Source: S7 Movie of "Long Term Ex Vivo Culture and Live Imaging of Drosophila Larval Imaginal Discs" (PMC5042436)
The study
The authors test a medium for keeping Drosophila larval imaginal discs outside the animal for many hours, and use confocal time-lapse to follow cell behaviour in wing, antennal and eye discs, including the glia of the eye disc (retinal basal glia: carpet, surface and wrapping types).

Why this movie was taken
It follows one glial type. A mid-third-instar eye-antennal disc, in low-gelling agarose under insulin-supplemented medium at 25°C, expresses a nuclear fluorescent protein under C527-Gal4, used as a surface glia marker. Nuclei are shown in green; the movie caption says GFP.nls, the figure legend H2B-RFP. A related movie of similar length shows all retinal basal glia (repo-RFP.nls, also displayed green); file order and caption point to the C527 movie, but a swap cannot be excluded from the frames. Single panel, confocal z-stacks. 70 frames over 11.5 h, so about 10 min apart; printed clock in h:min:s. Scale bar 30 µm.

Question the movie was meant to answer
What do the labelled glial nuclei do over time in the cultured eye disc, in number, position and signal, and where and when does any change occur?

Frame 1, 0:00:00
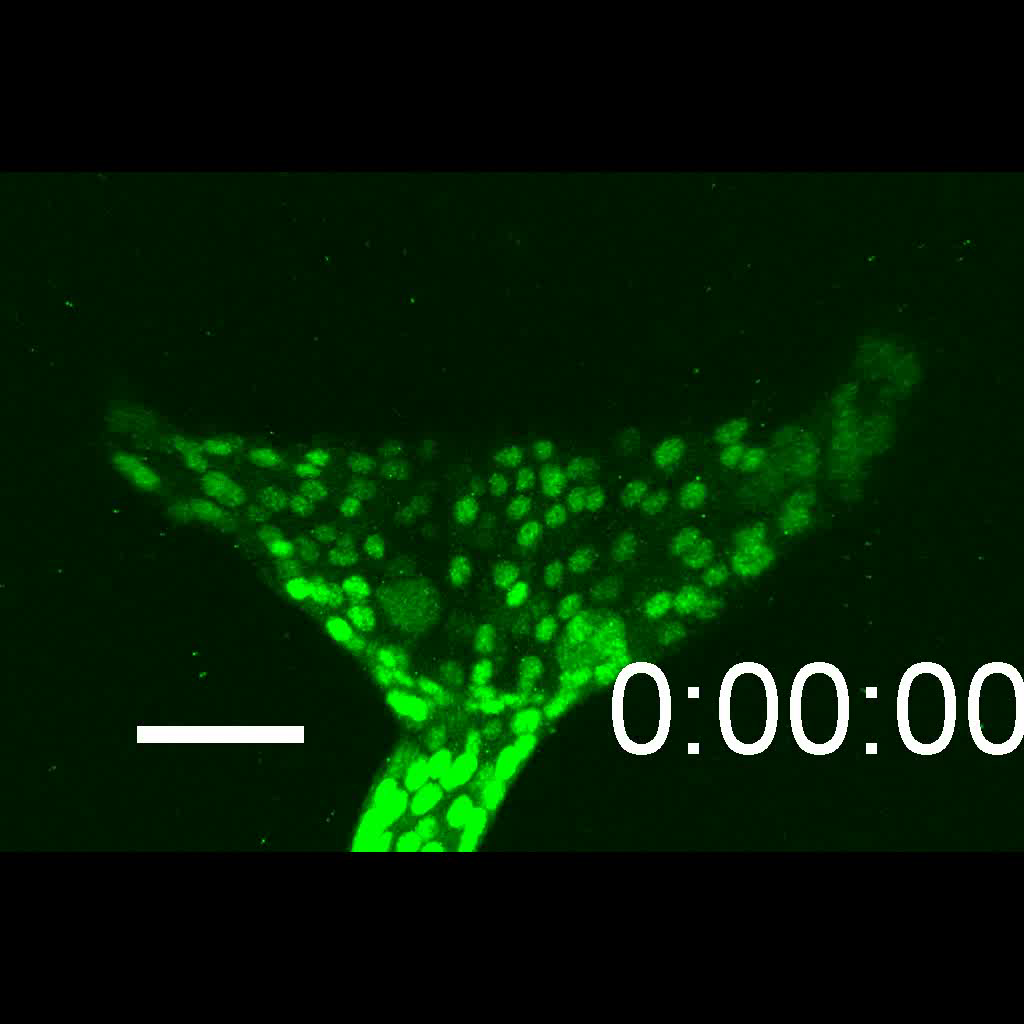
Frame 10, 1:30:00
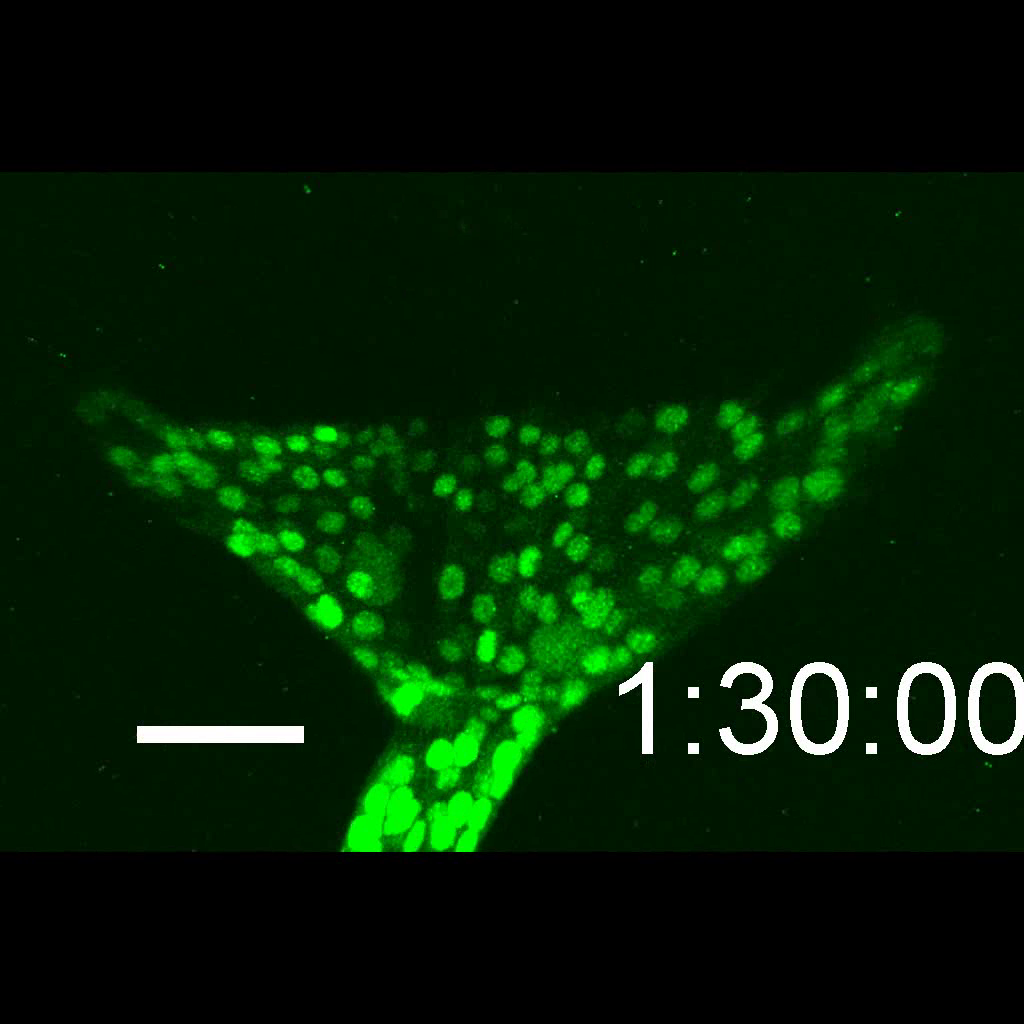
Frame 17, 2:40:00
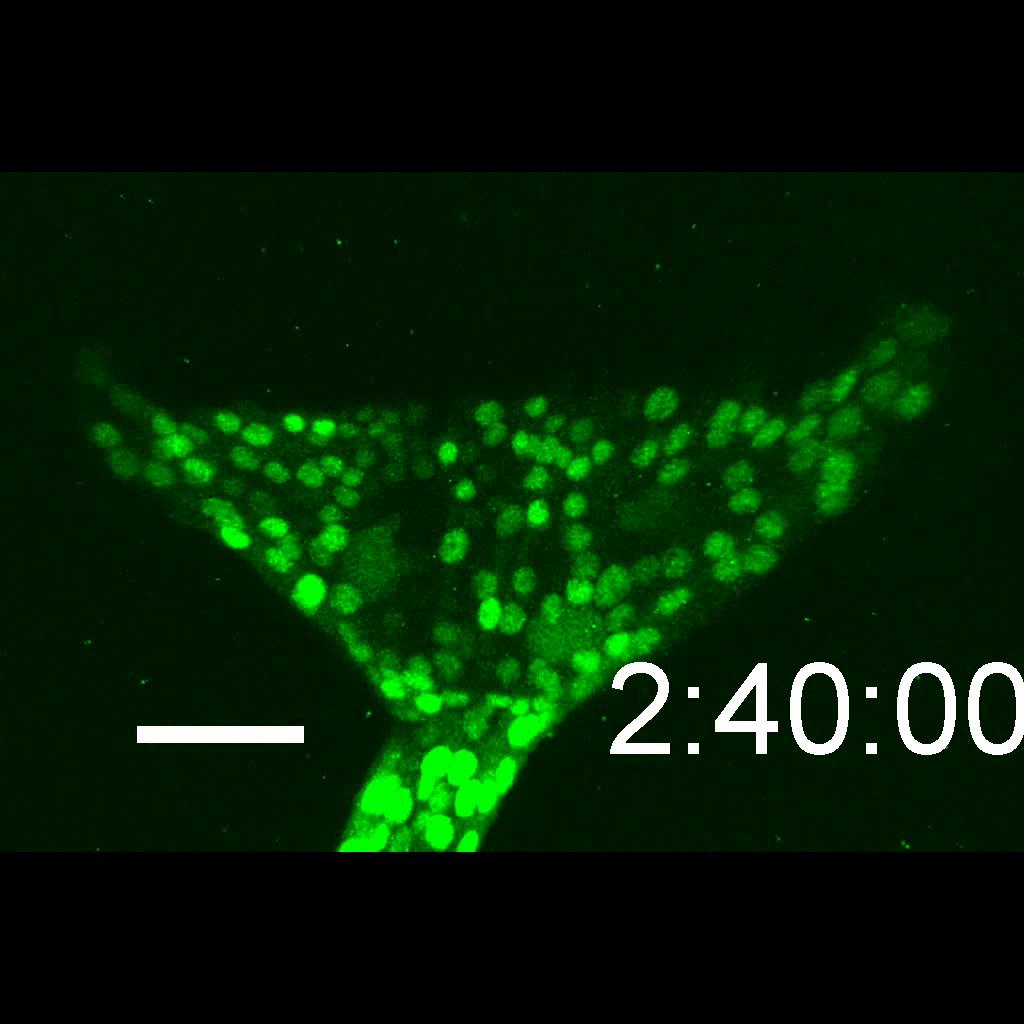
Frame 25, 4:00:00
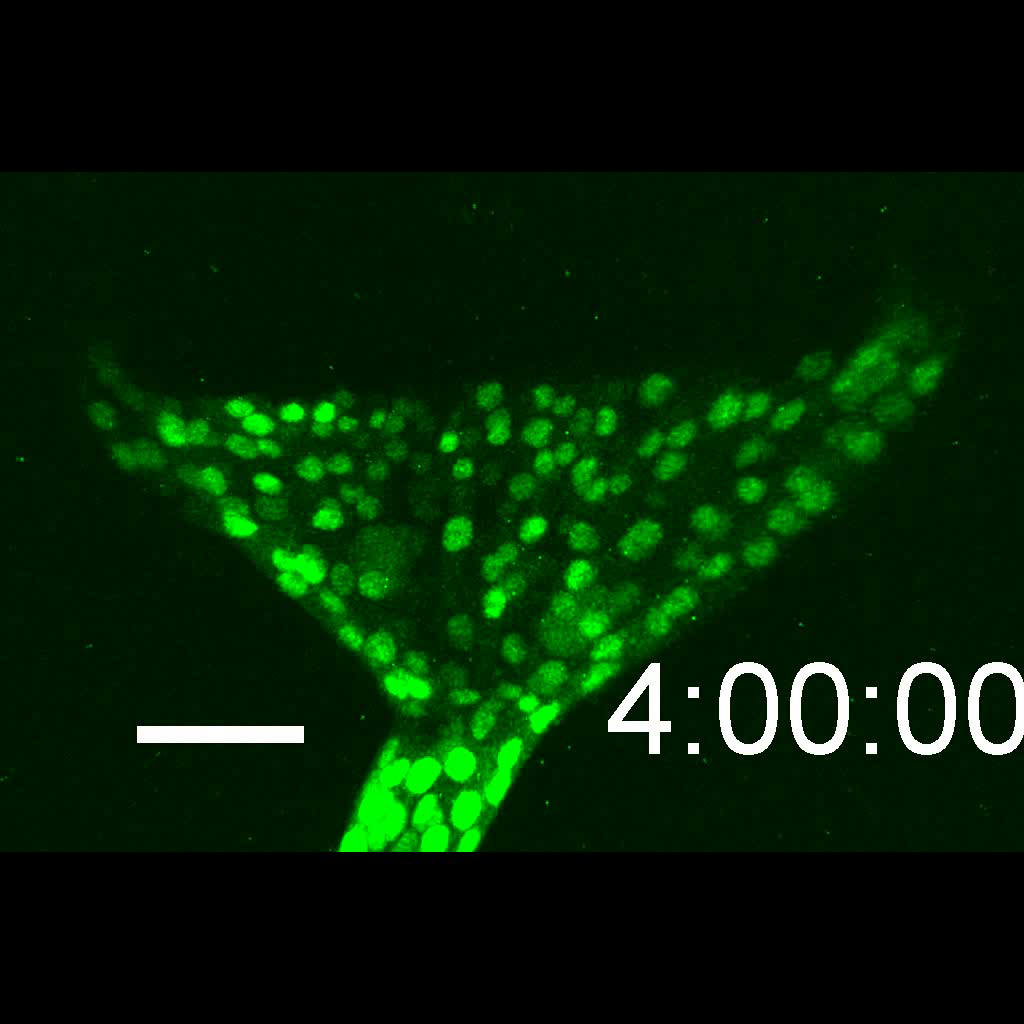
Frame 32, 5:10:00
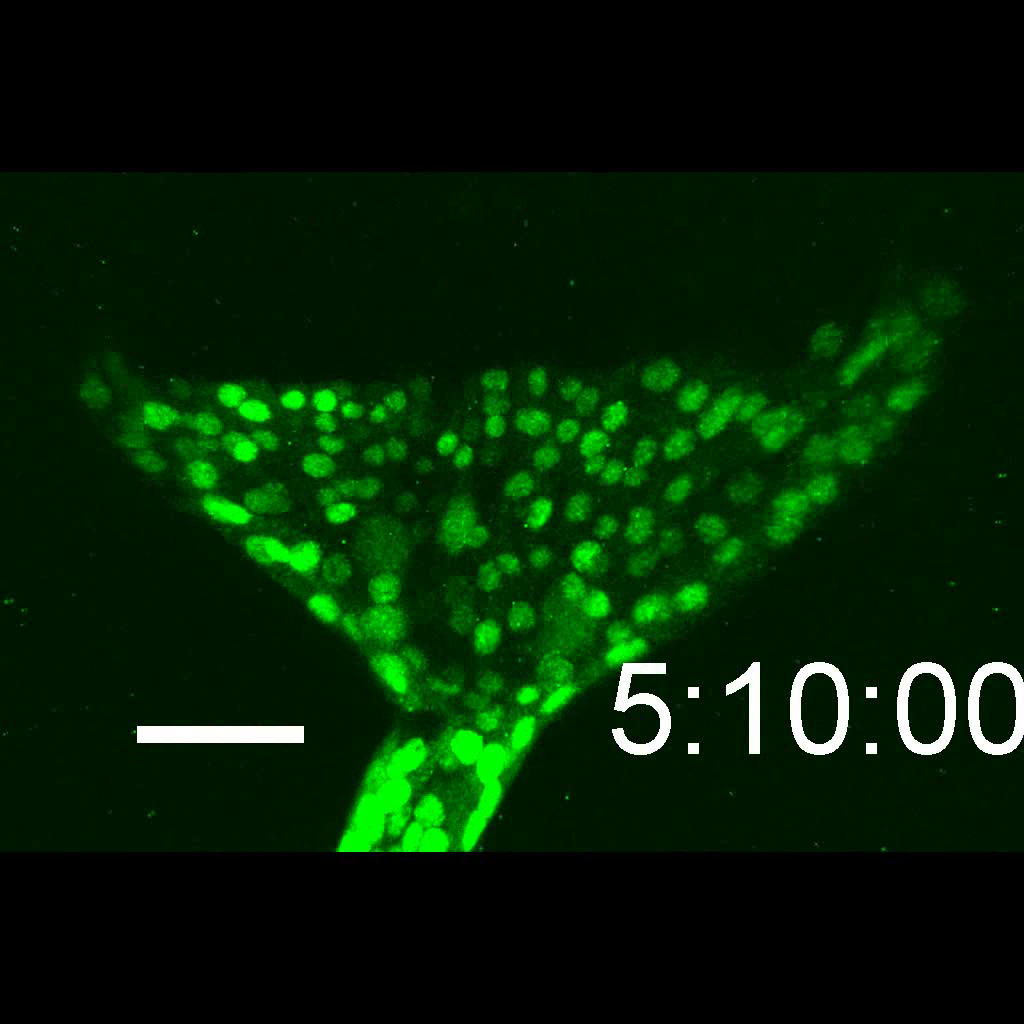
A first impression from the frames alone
A persistent midline strip of low C527 activity separates two glial territories near the front. Seen: the strip is poor in labelled nuclei from the first frame, sharpens late, and is bordered on its long-arm side by nuclei lined up toward the stalk. No bright nucleus clearly crosses it near the front, although a stalk-derived cell moves sideways across the base. From the notes: pan-glial nuclei are about as frequent in the strip as beside it, so it is not empty. Inference: it may hold a different glial state, such as wrapping glia, or mark the junction of the two carpet sheets that surface glia avoid crossing.

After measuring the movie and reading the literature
Fly eye glia: a marker-poor midline zone
In one cultured fly eye disc, a zone near the midline holds as many glial cells as its surroundings but most of those in its core (9 of 13 tracked pieces) show little of the surface-glia marker; there is no evidence that cells avoid crossing it.

A glial sheet spreads from the optic stalk under the fly eye, covered by two giant carpet cells, one per half. The first reader saw a midline strip poor in surface-glia (C527) nuclei and proposed a different glial state or a seam that cells avoid. No second C527 disc, wrapping-glia marker, carpet membrane or depth is available for this disc, so state and cause stay untested.

The useful control was found in the pan-glial movie S6: it is the same disc in a second channel. Nuclei register in matched frames, and the match decays as frames are offset in time. Every glial nucleus can therefore be asked whether it carries C527.

The zone is real in this one disc. After debris is filtered out, glial density in the core is 1.72, against 1.79 and 1.80 beside it. Low C527 is found in 9 of 13 tracked pieces, against 3 of 38 on the short-arm side, 12 of 31 in the next zone on the long-arm side, and 1 of 27 beyond that. A whole-disc scan over 240 pieces picks the same place (p=0.002). These pieces are not all different cells, so that p is generous. Other results narrow the claim. The core does not differ significantly from its long-arm neighbour (p=0.064), so the pattern is a zone with one sharp edge and one soft side, not a clean strip. Only four of eight single frames pass the scan. A second low patch appears early at x 600-640 and fades. The core does not sharpen late: its low fraction falls from 0.78 to 0.52.

The barrier reading is not supported. Few tracks cross the strip, but equally few cross parallel lines elsewhere, because these glia advance nearly in parallel. My tracker recovered only 19 of 40 injected crossers, so a weak barrier is neither shown nor excluded.

What the cells are is inference. Wrapping glia are a candidate, since a fraction of retinal glia lack C527 and elongated low nuclei lie at the base. Against this, 0 of 16 low pieces moved backward, as most MZ97+ nuclei do. No strip piece lost C527 within its length (0 of 23), so the state mostly predates the movie. In another disc (S11) the carpet border lies just beside the left carpet nucleus, as the zone does here, but the relative positions only overlap (0.41-0.54 against 0.31-0.46). Published work puts that junction at the equator.

Verdict: a single-disc pattern of known glial types, perhaps near a known seam. The paper reports the carpet tiling (Fig 7) but not this zone (Figs 5, 6).

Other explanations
1. Empty gap or deep fold: against - Repo nuclei fill it at 1.72 v 1.79/1.80 per 10 px with comparable brightness. Green lost more than red with depth cannot be excluded in projections. About 8%.
2. Chance clustering of C527-low glia (53 of 240 pieces) carried forward in parallel: for - one disc, 13 strip pieces, second low patch at x 600-640, only 4 of 8 single frames pass the whole-field scan, p=0.064 against the long-arm neighbour. Against - whole-disc scan over pieces p=0.002. About 30% as the reason it is at the midline.
3. Barrier to crossing: for - almost no crossings. Against - equally few at all parallel lines; net sideways drift above 40 px in only 6 of 331 pieces; tracker found only 19 of 40 injected crossers, so a weak barrier could neither be shown nor excluded. About 7%.
4. Debris puncta counted as C527-negative nuclei: tested by size and brightness filter; low fraction 0.62 to 0.60 only. Rejected.

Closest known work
PMC7595039 (opened, passages) is nearest: carpet membranes form a septate junction at the dorsoventral midline; 81% of retinal glia C527+, 34% MZ97+, wrapping glia all apical. Same: C527-negative glia and a midline seam are known. Left as new: the concentration of C527-low glia near the midline in one disc; its figures could not be viewed, so it may be visible there. PMC5042436 (opened; source): carpet tiling, C527 and MZ97 behaviour, no strip in passages or Figs 5-7. PMC6449730 (opened, passages): carpet cells respect the equator; path knockdown opens the junction. PMC5796731 (opened, passages): carpet nuclei never in the midline. PMC6107658 (opened, passages): wrapping-glia clones ordered by position, one medial. Silies 2007 was not read.

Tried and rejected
Empty strip or fold. Debris puncta as the cause. Special avoidance of crossing. Late sharpening. Backward wrapping-glia migration (0 of 16 low pieces; 3 of 20 all strip pieces). C527 loss inside the strip during a track piece (0 of 23). One MZ97 midline strip in S8 (several central streams by eye). Limits: strip edges chosen from the same data, though the whole-disc scan finds the same place; tracks are fragments; carpet-nucleus masking imperfect; no depth.

